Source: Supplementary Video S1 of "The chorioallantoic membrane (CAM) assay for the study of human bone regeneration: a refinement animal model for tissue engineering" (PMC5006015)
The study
The authors cut small cylinders of living bone (6 mm outer diameter, 4-6 mm long, with a 2 mm drilled empty core as a defect) from femoral heads of patients having hip replacement. They place them on the CAM, the extraembryonic membrane of the chick egg, or in culture dishes, for 7 days, and test whether the CAM can serve as a bioreactor for studying human bone repair.

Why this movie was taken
It documents the graft site in the egg at harvest. Cylinders were put on the CAM through a shell window at day 10 of incubation, the window was sealed, and the egg was incubated for one more week. The view is a single colour panel in ordinary light, apparently through a stereomicroscope, with a wider view of the opened egg first and a closer view later. No fluorescent marker is shown; whether this egg carried GFP is not stated. No clock or scale bar is printed.

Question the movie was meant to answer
What do the graft site and the surrounding membrane look like at harvest, and is there any sign of chick blood flow there?

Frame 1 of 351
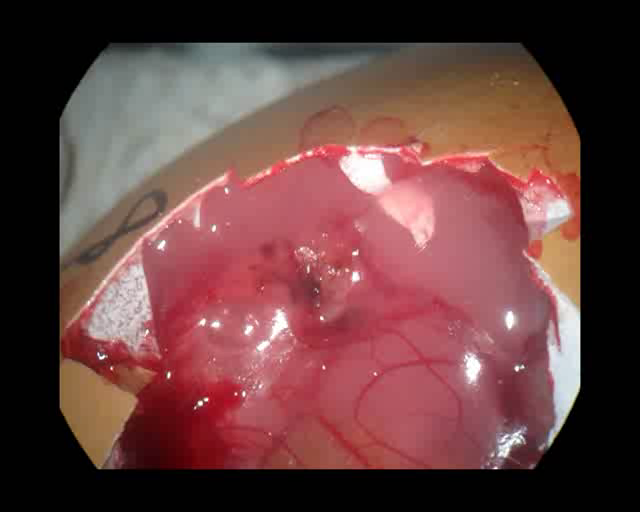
The chorioallantoic membrane (CAM) is the embryo's breathing and waste-handling organ. Chorion and allantois fuse beneath the shell, and the embryo's heart drives blood through their arteries into a dense capillary bed, where it takes up oxygen through the shell pores before returning by veins. Because the membrane is richly perfused and the embryo's adaptive immunity is still immature, human tissue laid on it can survive and may be invaded by chick vessels. Here the graft is living femoral-head bone, with its own marrow and bone cells and a drilled core as the defect. The question is whether the CAM supports it as a bioreactor.

Placed at day 10 and kept for a week, the graft is now at about day 17, near hatching. The window has been cut wide, and blood wets the broken shell edge and pools beside the tissue, so opening the egg has probably torn CAM vessels. The rough, dark-pitted mass in the centre is probably the bone cylinder, partly covered or embedded in membrane. Branching, blood-filled vessels curve through the tissue next to it, so a vascular bed persists nearby. One frame cannot show whether that blood is moving, or whether any vessel enters the bone.

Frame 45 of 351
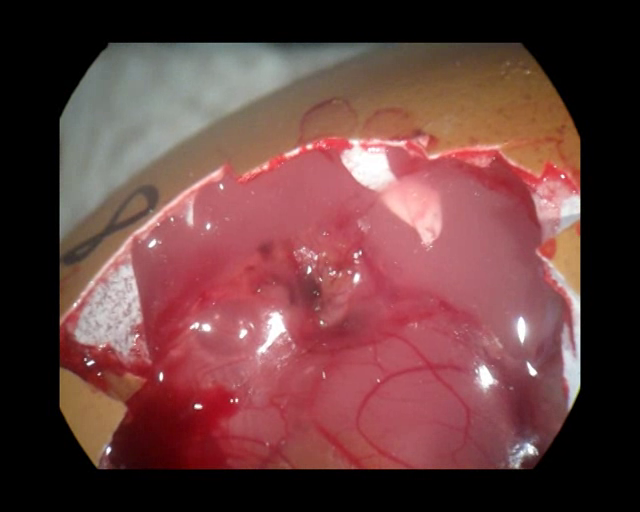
The graft and the membrane holding it are beating. About every ten frames, four times in this stretch, the bone jumps slightly toward the cut edge that carries the pale flap, within two or three frames, then settles back more slowly. The broad glint on the vessel-bearing membrane flares with each jump, while the shell does not share the rhythm. A quick rise and slow fall this regular is most likely the embryo's heartbeat, passed on through CAM arteries or through the body and fluid beneath. With no clock the rate is uncertain; at an ordinary 25-30 frames per second it would be about 150-185 beats per minute, near the low end of the 160-300 documented for chick embryos (PMC7472362).

A separate shift appears in the wet membrane near the shell, away from the graft: its glint abruptly doubles in length, stays long for about fourteen frames, then splits. An embryo moving below could do this, though handling is not excluded.

The curving vessels stay filled and keep their branching, and the pooled blood does not visibly spread, so bleeding from opening the egg is slow or has stopped. The beat implies a working heart, but no red cells are seen moving in these vessels.

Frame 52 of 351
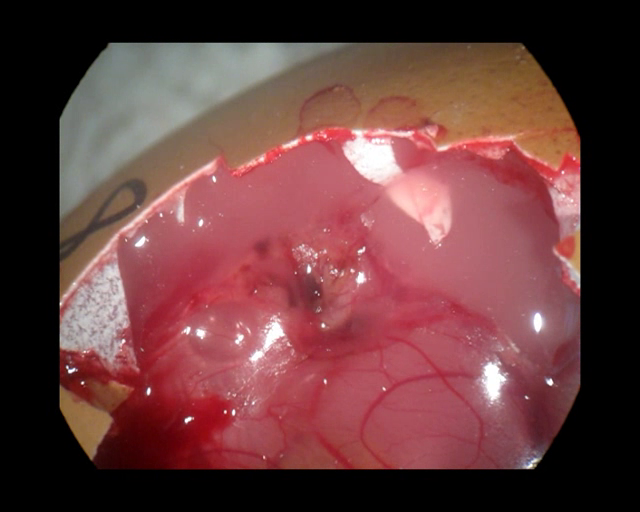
The graft and its vascular bed beat once more near the end of this short interval, in time with the earlier rhythm. The graft shifts quickly toward the flap-bearing edge, and the wet surface over the nearby vessels reflects light more broadly at the same moment, so that broadening is the pulse tilting the membrane.

The vessels beside the bone look slightly larger, but the shell edge and the graft enlarge by about the same proportion as the view closes in, so this is not vasodilation or vessel growth, which would in any case take far longer. The vessels keep their branches and stay filled, and the pooled blood does not visibly advance, which still fits bleeding that is slow or has stopped.

Reddened bands of membrane run from the graft margin into the surrounding tissue. They may be vessels drawn toward the implant, as CAM grafts often provoke, or folds where the membrane has thickened and puckered around it; this view cannot separate the two. Blood moving inside the vessels is still not seen directly.

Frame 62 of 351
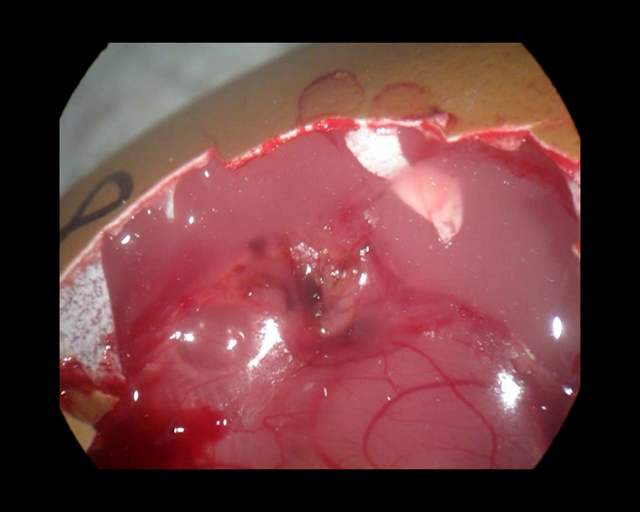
The graft rides one further heartbeat-like pulse: it settles slowly through most of this stretch, then jumps back toward the flap-bearing edge near the end, and the glint over the vessel-bearing membrane flares with it. The beat therefore continues on schedule beneath a steady change of view.

The vessel arc beside the bone, the graft and the notches in the shell edge all enlarge by roughly 8% as the view keeps closing in, so the vessels are not dilating. The blood pool grows only in that same proportion, so it is not visibly spreading.

The smooth, evenly flushed membrane between the graft and the shell shows few distinct vessels. In CAM of this age the gas-exchange capillaries form a plexus too fine to resolve here, and their blood probably contributes to that flush, although blood-tinged fluid could look similar. The translucent dome beside the graft keeps its shape; it may be a fluid-filled membrane fold. The pulse shows a living host, but blood moving through these vessels, or entering the bone, remains unseen.

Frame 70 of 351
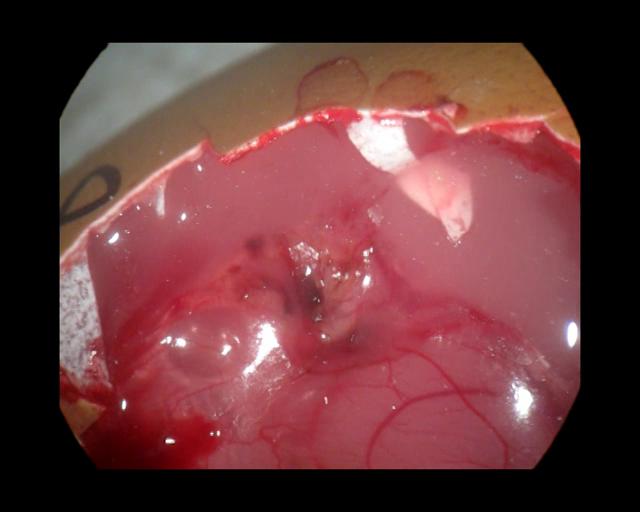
The graft and membrane are in the slow, settling phase between two beats. The bone eases back for most of this stretch, and the glint on the vessel-bearing membrane shrinks with it; the next quick rise only begins as the stretch ends. The interval is shorter than one full beat, so the calm here is not a pause in the rhythm.

The bone, the curving vessels beside it and the shell edge enlarge together by about 7% as the view keeps closing in, so the vessels are neither dilating nor emptying. The blood pool does not advance across the tissue.

A pale flap, tinged with pink, hangs from the cut shell edge and keeps its shape. It is probably shell membrane, perhaps with some CAM attached. In chick eggs of this age the CAM adheres closely to the inner shell membrane, so peeling away shell readily tears its vessels, which would explain the blood along the rim without the graft itself bleeding.

The dark cleft in the graft also persists. It could be the drilled core, clotted blood or a shadowed fold, so it cannot yet be read as either dead tissue or an ingrowing vessel.

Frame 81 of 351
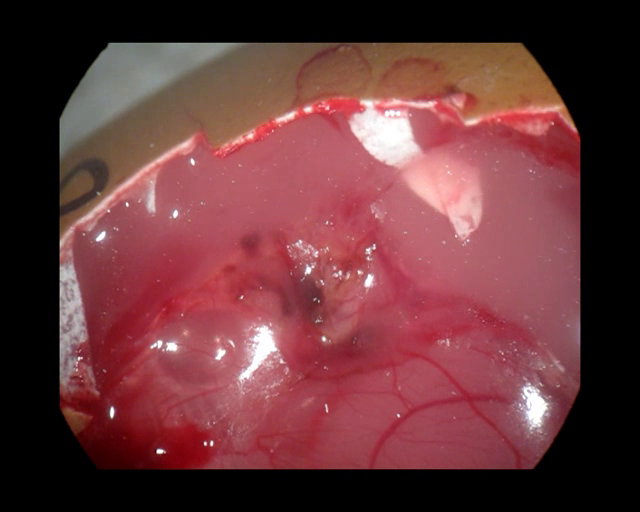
The graft and its vascular bed beat twice in this stretch, at the start and again near the end, on the same ten-frame rhythm. Bone, vessels and shell edge also enlarge together by roughly 6% as the view closes in, but the shell does not join the beat. The vessels stay filled, and the blood pool does not advance over the membrane.

The closer view makes the layout beside the graft easier to read. One vessel runs outward from the tissue at the graft's margin, giving off finer branches, and appears to cross the broad curved vessel rather than merge with it. That suggests two vessels at different depths, perhaps an artery and a vein of the CAM, or one in the CAM and one in tissue beneath it. In the CAM, arteries bring darker, oxygen-poor blood and veins return brighter blood, but the shades here are too similar to assign either. The outward-running vessel shows that chick supply probably reaches the tissue around the graft. The beat makes it likely that the chick heart is driving blood, but movement inside this vessel, or entry into the bone, is still not shown.

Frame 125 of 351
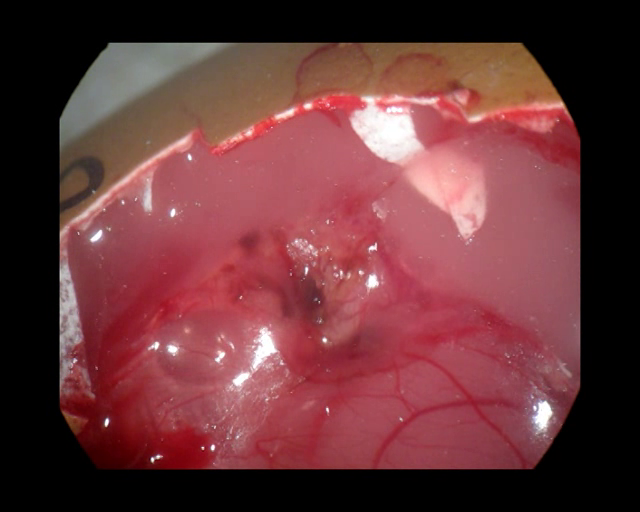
The beat now stands out plainly, because the view is nearly still. Four times in this stretch, about every ten frames, the graft jumps toward the flap-bearing edge and settles back more slowly, while the broad glint on the membrane swells sharply and fades in step. The vessels beside the bone bob with the same timing but about half as far, and the cut shell edge hardly moves. The motion therefore belongs to the tissue, not to the camera or a hand on the egg. Its steadiness and quick-rise, slow-fall form make the embryo's heartbeat the most likely driver. In younger chick embryos at room temperature, CAM arteries pulse and shift at about 3 per second (PMC4696805), in the range this beat would have at ordinary video speed.

Two of the four lifts are about twice as large, and a small glint over the reddened band beside the bone vanishes after each of them before recovering. These could be extra embryo movements timed near a beat, or stronger beats.

Vessel width shows no measurable pulse, so the tissue is seen to be moved, not the blood within it. The vessels stay filled, the blood pool does not advance, and flow into the bone remains unshown.

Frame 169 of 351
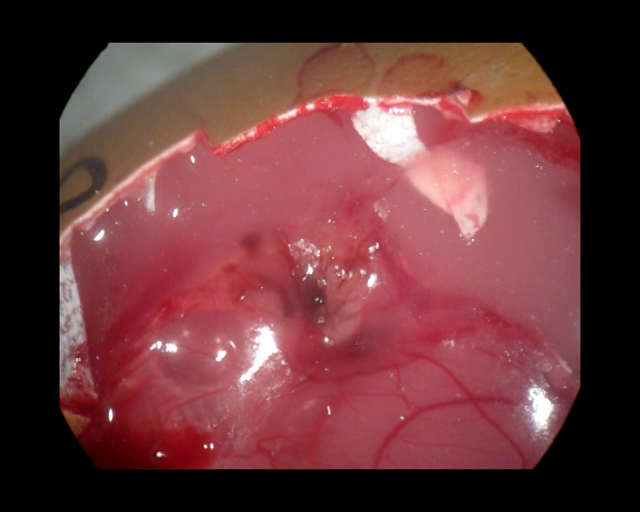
The graft and membrane go on beating, five times in this stretch at the same spacing, and one lift is again about twice as large as its neighbours. The small glint over the reddened band disappears around that larger lift and returns afterwards, while the large glint farther out flares at every beat. The rhythm's constancy from stretch to stretch supports a heart at work, with the larger lift perhaps an embryo movement added to it.

The shell, graft and vessels also slide once, slowly and all together, in the middle of the stretch, most likely because the camera or egg was moved. This drift does not follow the beat, so the egg is not rocking with it. At each beat the shell stays still and the tissue moves alone.

Motion is strongest over the graft itself, and neighbouring points on it rise together, as expected if the implant is held by adherent membrane. The vessels keep their width, filling and branching, and the blood pool does not spread. The graft therefore sits in a pulsing, intact-looking vascular bed, but blood moving within the vessels, and vessel entry into the bone, remain unshown.

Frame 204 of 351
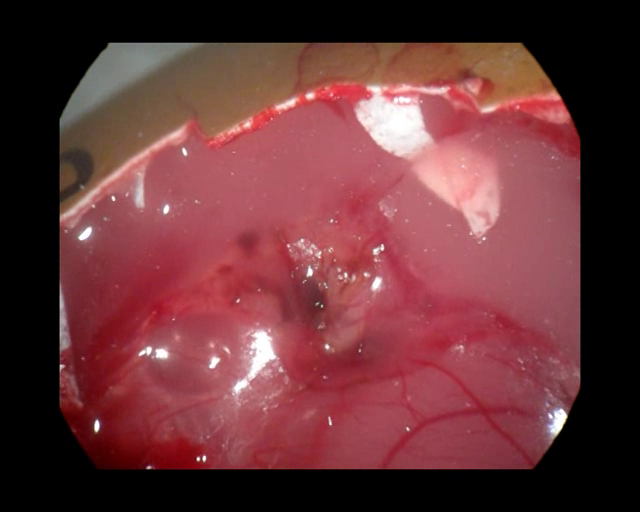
The graft and its vascular bed beat three more times, the middle lift being the larger kind that came after several ordinary ones before. The small glint on the nearby membrane fades around that larger lift while the shell stays still, so it is the tissue that moves. The vessels beside the bone keep their branching and filling, and the late increase in their size matches the roughly 6% enlargement of the shell edge and graft as the view closes in again. The blood pool does not advance across the membrane, so there is still no sign of brisk bleeding.

A dark, blurred patch in the membrane beside the bone keeps its shape and its place relative to the graft, and it bobs with the beat. Free blood would probably drift or spread, so this may be clotted blood held in the tissue, or a bone fragment or vessel lying deeper.

The shell shifts at the end of the stretch simply because the view enlarges. The pulse supports a living host with a beating heart; blood moving in the vessels is still not seen directly.

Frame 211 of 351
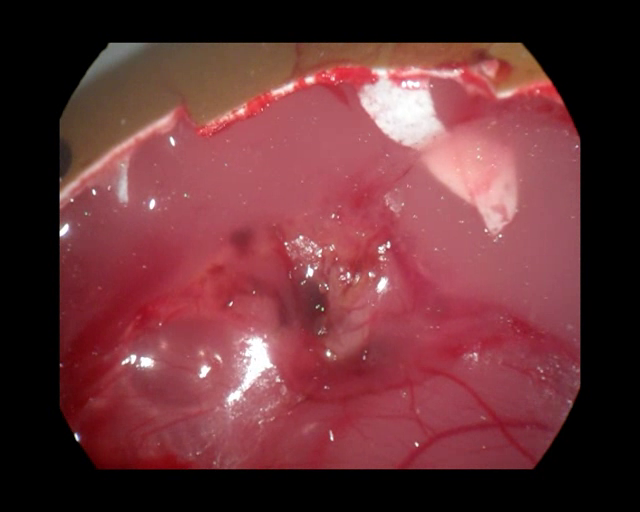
The graft beats once in this short stretch, a small lift on schedule beneath a steady change of view. The bone, the vessels, the blotch beside the bone and the cut shell edge all enlarge together by roughly 10%, so the vessels are not dilating, and they stay filled. The blood pool is now partly out of view, so its retreat from sight is not clearance.

The closer view makes the fine supply easier to follow. A slender branch leaves a vessel that runs along the graft's lower margin, close to where the outward-running vessel emerges, and reaches the broad curved vessel. If they truly join, these vessels belong to one network; if the branch only passes over, they may lie at different depths, as I suggested earlier. Either way, chick vessels approach the implant closely, but vessel entry into the bone and moving blood remain unshown.

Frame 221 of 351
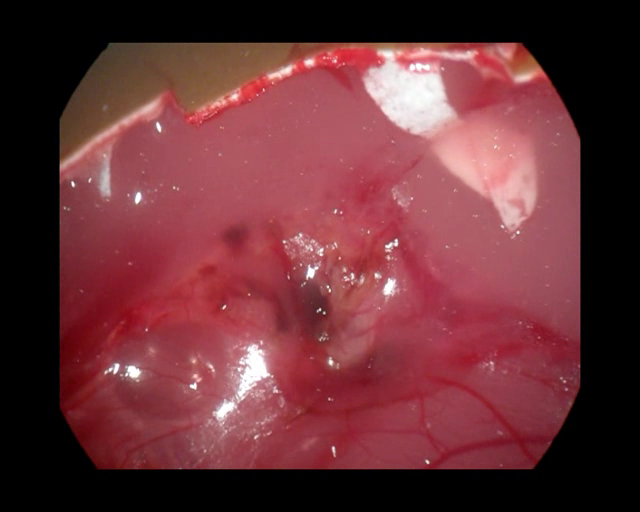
The graft makes one more beat, a lift toward the flap-bearing edge somewhat larger than the last. Otherwise the bone, the vessels, the dark blotch and the cut shell edge spread apart together by roughly 9% as the view closes in, so the vessels are neither dilating nor sprouting. They stay filled, without fresh bleeding around the graft.

The closer view draws attention to the pale, smooth tissue at the lower side of the graft mass, beside the dark cleft. Faint reddish lines seem to cross it. They may be small chick vessels in membrane that has grown or folded over the bone, which would bring blood right to the implant's surface, but blood caught in creases would look much the same. Even if they are vessels, lying over the graft is not the same as growing into its marrow spaces; distinguishing the two would need tissue sections. The beat passes through this tissue, but blood moving in it remains unshown.

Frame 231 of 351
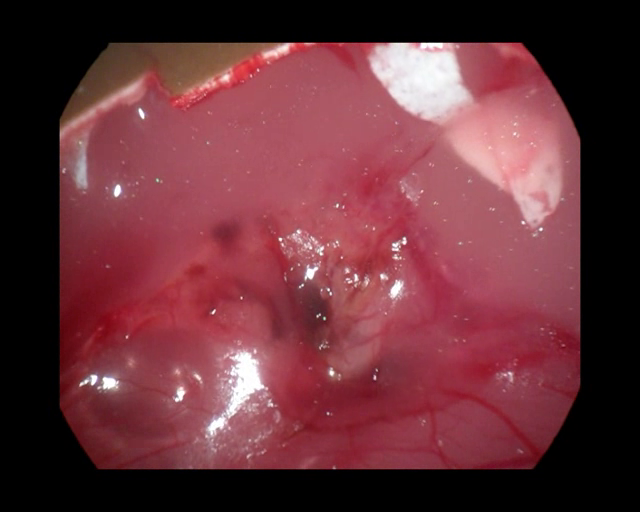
The graft beats once in this stretch, again as a quick lift and slow return of the bone with the tissue around it. The bone, the nearby vessels, the dark blotch and the shell edge spread apart together by roughly 11% as the view closes in, so nothing is dilating, sprouting or bleeding afresh, and no vessel visibly empties.

The faint reddish lines over the pale tissue at the graft's lower side hold their course and now look finer and partly branched. That modestly favours small chick vessels in covering membrane over blood caught in creases, although they cannot be traced back to a feeding vessel.

A reddened band also runs from the graft's upper margin toward the base of the pale flap, ending in a thin, straight streak. CAM vessels usually curve and branch, so this streak may be a fold pulled tight between the graft and the shell-side membrane, though a stretched vessel would look similar. Blood moving in the vessels and entry into the bone remain unshown.

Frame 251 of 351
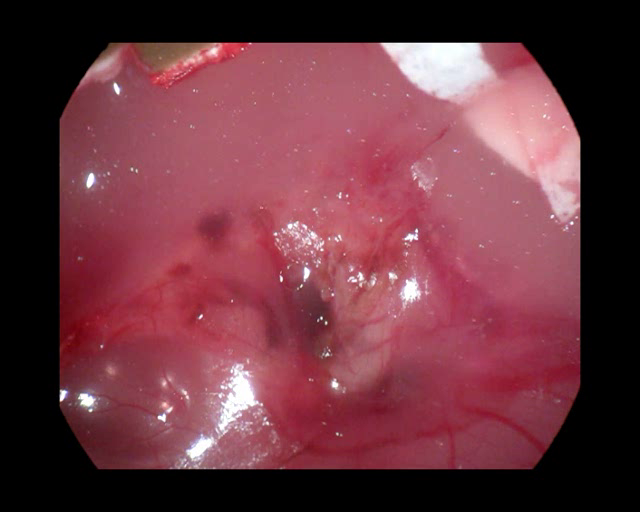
The graft makes an ordinary beat and then, late in this stretch, one of the larger lifts, about twice the usual size. The jump takes only one or two frames and starts when the next ordinary beat is due. The membrane just beyond the graft tilts with it: its small glints vanish together and have barely begun to return by the end, and the streak near the pale flap shifts at the same moment. A streak that moves with the graft may be a fold or a vessel, but it is attached to the tissue that beats. An embryo movement added to the heartbeat could produce such a lift, as could a stronger beat.

Otherwise, bone, shell and vessels enlarge together by about 14% as the view closes in, without dilation, emptying or fresh bleeding. Thin vessels now show as branching across the translucent dome, supporting a vascularised membrane raised over fluid. Blood moving in the vessels and vessel entry into the bone remain unshown.

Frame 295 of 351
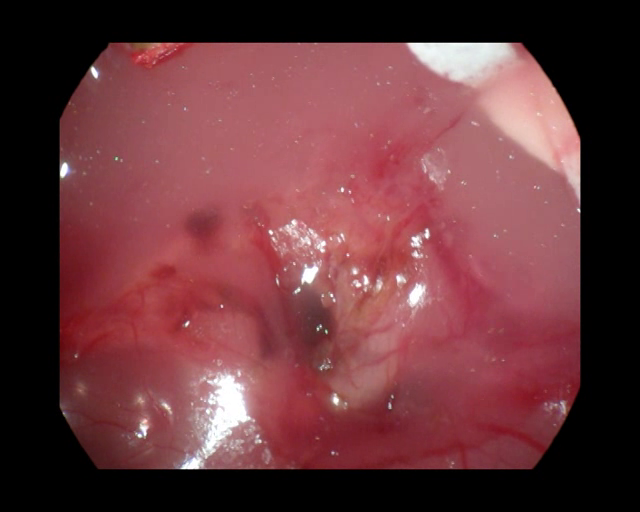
The graft recovers from its larger lift and beats steadily, five times in this stretch, the last just as the stretch ends. The glints on the membrane beyond it return within one beat and then persist while the vessels keep their layout, so the larger lift was brief and reversible rather than a lasting collapse. The unchanged spacing of the beats through and after it fits a heart that keeps its rhythm while something else, perhaps the embryo's body, adds an occasional push. Bone, vessels and shell edge otherwise enlarge by roughly 10% as the view closes in, so nothing is dilating, sprouting or bleeding afresh.

The lines over the pale tissue now show clearer branching, and a fine one follows its outer margin. Branching that persists across several views strengthens the case for small vessels in covering membrane over blood caught in creases. They are probably chick vessels, but no feeding trunk can be traced, and blood moving in them and vessel entry into the bone remain unshown.

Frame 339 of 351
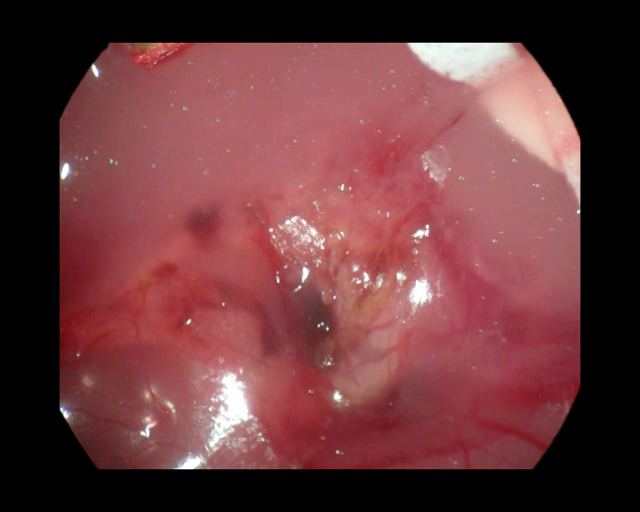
The beating graft is seen here at its clearest, because the view has stopped closing in. Four times, about ten frames apart, the bone jumps toward the flap-bearing edge while the cut shell and the shell-side membrane hold their places. The first and last lifts are the larger kind: the large glint on the vascularised dome shrinks and then recovers, and small glints on the membrane below the graft vanish and return. Two ordinary beats fall between them, so the larger lifts keep step with the beat rather than coming at random.

The cleft, the pale tissue with its branching lines and the glints on the graft move as one, as expected if the implant is held by adherent membrane. The heartbeat is the most likely source of the regular pulse. The larger lifts may be embryo movements or stronger strokes; amnion contraction is usually slower than this, so it is a weaker candidate.

The vessels keep their filling and branching, with no fresh bleeding. A pulsing graft site is strong indirect evidence that the chick circulation is working, but blood moving in a vessel, or entering the bone, remains unshown.

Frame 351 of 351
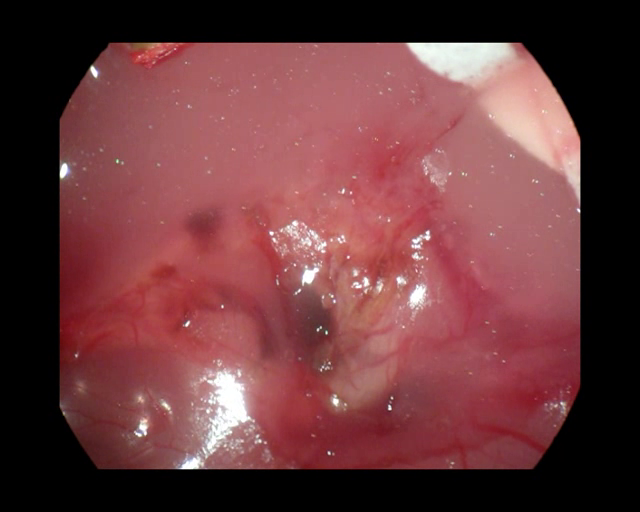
The graft beats once more: it is still settling from the last large lift, then jumps by an ordinary amount and eases back, again against a still shell. The dome's large glint, narrowed after that lift, broadens as the tissue settles and stays broad, the glint above the dark cleft swells in step, and small glints reappear on the membrane below the graft. The cleft and the pale tissue with its branching lines shift together, supporting a graft anchored in adherent membrane. The quick jump and slow return repeat the form and timing of the earlier beats, so this is most likely the heartbeat, laid over a slower recovery from the larger lift.

The vessels stay filled, with no fresh bleeding. At harvest, then, the bone sits embedded in vascularised chick membrane that pulses with a living embryo, probably with small vessels over its surface. Chick blood clearly surrounds it, and a beating heart makes circulation likely, but this movie does not show blood moving in a vessel or entering the bone; a flow tracer and tissue sections would be needed.

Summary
The CAM carries chick blood through a branching vascular bed for gas exchange, and this same bed can nourish tissue laid on it. Here, about a week after grafting (day 17), the human bone appears as a rough mass embedded in reddened membrane, with blood-filled vessels close by (frame 1). From start to end the graft and its membrane beat: about every 9.8 frames, roughly 35 times, the bone jumps quickly toward the flap-bearing shell edge and settles back more slowly. The shell does not share this rhythm (clearest in frames 85–195 and 300–351), so camera or handling cannot explain it; the embryo's heartbeat most likely does. From about frame 90, roughly every third beat is larger, up to twice the usual size (for example frames 90, 119, 148, 246, 305 and 334). The vessels enlarge only as the view closes in and keep their filling and branching, and pooled blood does not spread. Opening the egg therefore probably tore rim vessels without continuing brisk bleeding. Closer views (frames 204–295) resolve fine branching lines over pale tissue at the graft's lower side, probably chick vessels in covering membrane. No vessel growth or healing could be seen at this timescale.

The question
The movie answers this largely, but flow only indirectly. It shows the appearance at harvest clearly: the bone sits in wet, blood-rich membrane, with larger vessels running close to its margin (frames 70 and 204) and fine, branching, probably vascular lines over its lower surface (frames 231 and 351). A steady pulse moves the graft and, less far, the vessels beside it. This is good evidence of a beating chick heart and makes circulation at the site likely. With no clock the rate is uncertain; at 25–30 frames per second it would be about 150–185 beats per minute, near the low end of the 160–300 documented for chick embryos (PMC7472362). Blood flow itself is not seen: no moving red cells, filling front or pulsing of vessel width can be made out. Entry of chick vessels into the bone, and survival of its human cells, cannot be judged from this surface view.

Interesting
First, the whole graft rides the pulse, moving about twice as far as the vessels beside it (frames 85–195). This suggests that it is firmly held in adherent membrane over a strong source of motion, perhaps an artery or the embryo's body. I am confident of the rhythm, moderately sure of attachment, and less sure of the source. High-speed video with a simultaneous heart recording, laser speckle flow imaging and a gentle pull test would separate the possibilities.

Second, the larger lifts come about every third beat, and once after four (frames 90–334). They could be embryo movements that happen to keep step with the heart, or beats of uneven strength, for example in a cooling egg. Confidence in the cause is low. A simultaneous electrocardiogram, and the same egg warmed or sedated, would tell.

Third, fine branching lines cross the pale tissue over the graft, and thin vessels cross a translucent dome beside it (frames 231 and 351). The lines may mean that chick vessels have spread over the implant, and the dome may be membrane raised over trapped fluid. I am moderately sure the lines are vessels, but not that they enter bone. Fluorescent lectin injected into the chick circulation, followed by sections stained with chick-specific endothelial markers, would test this.

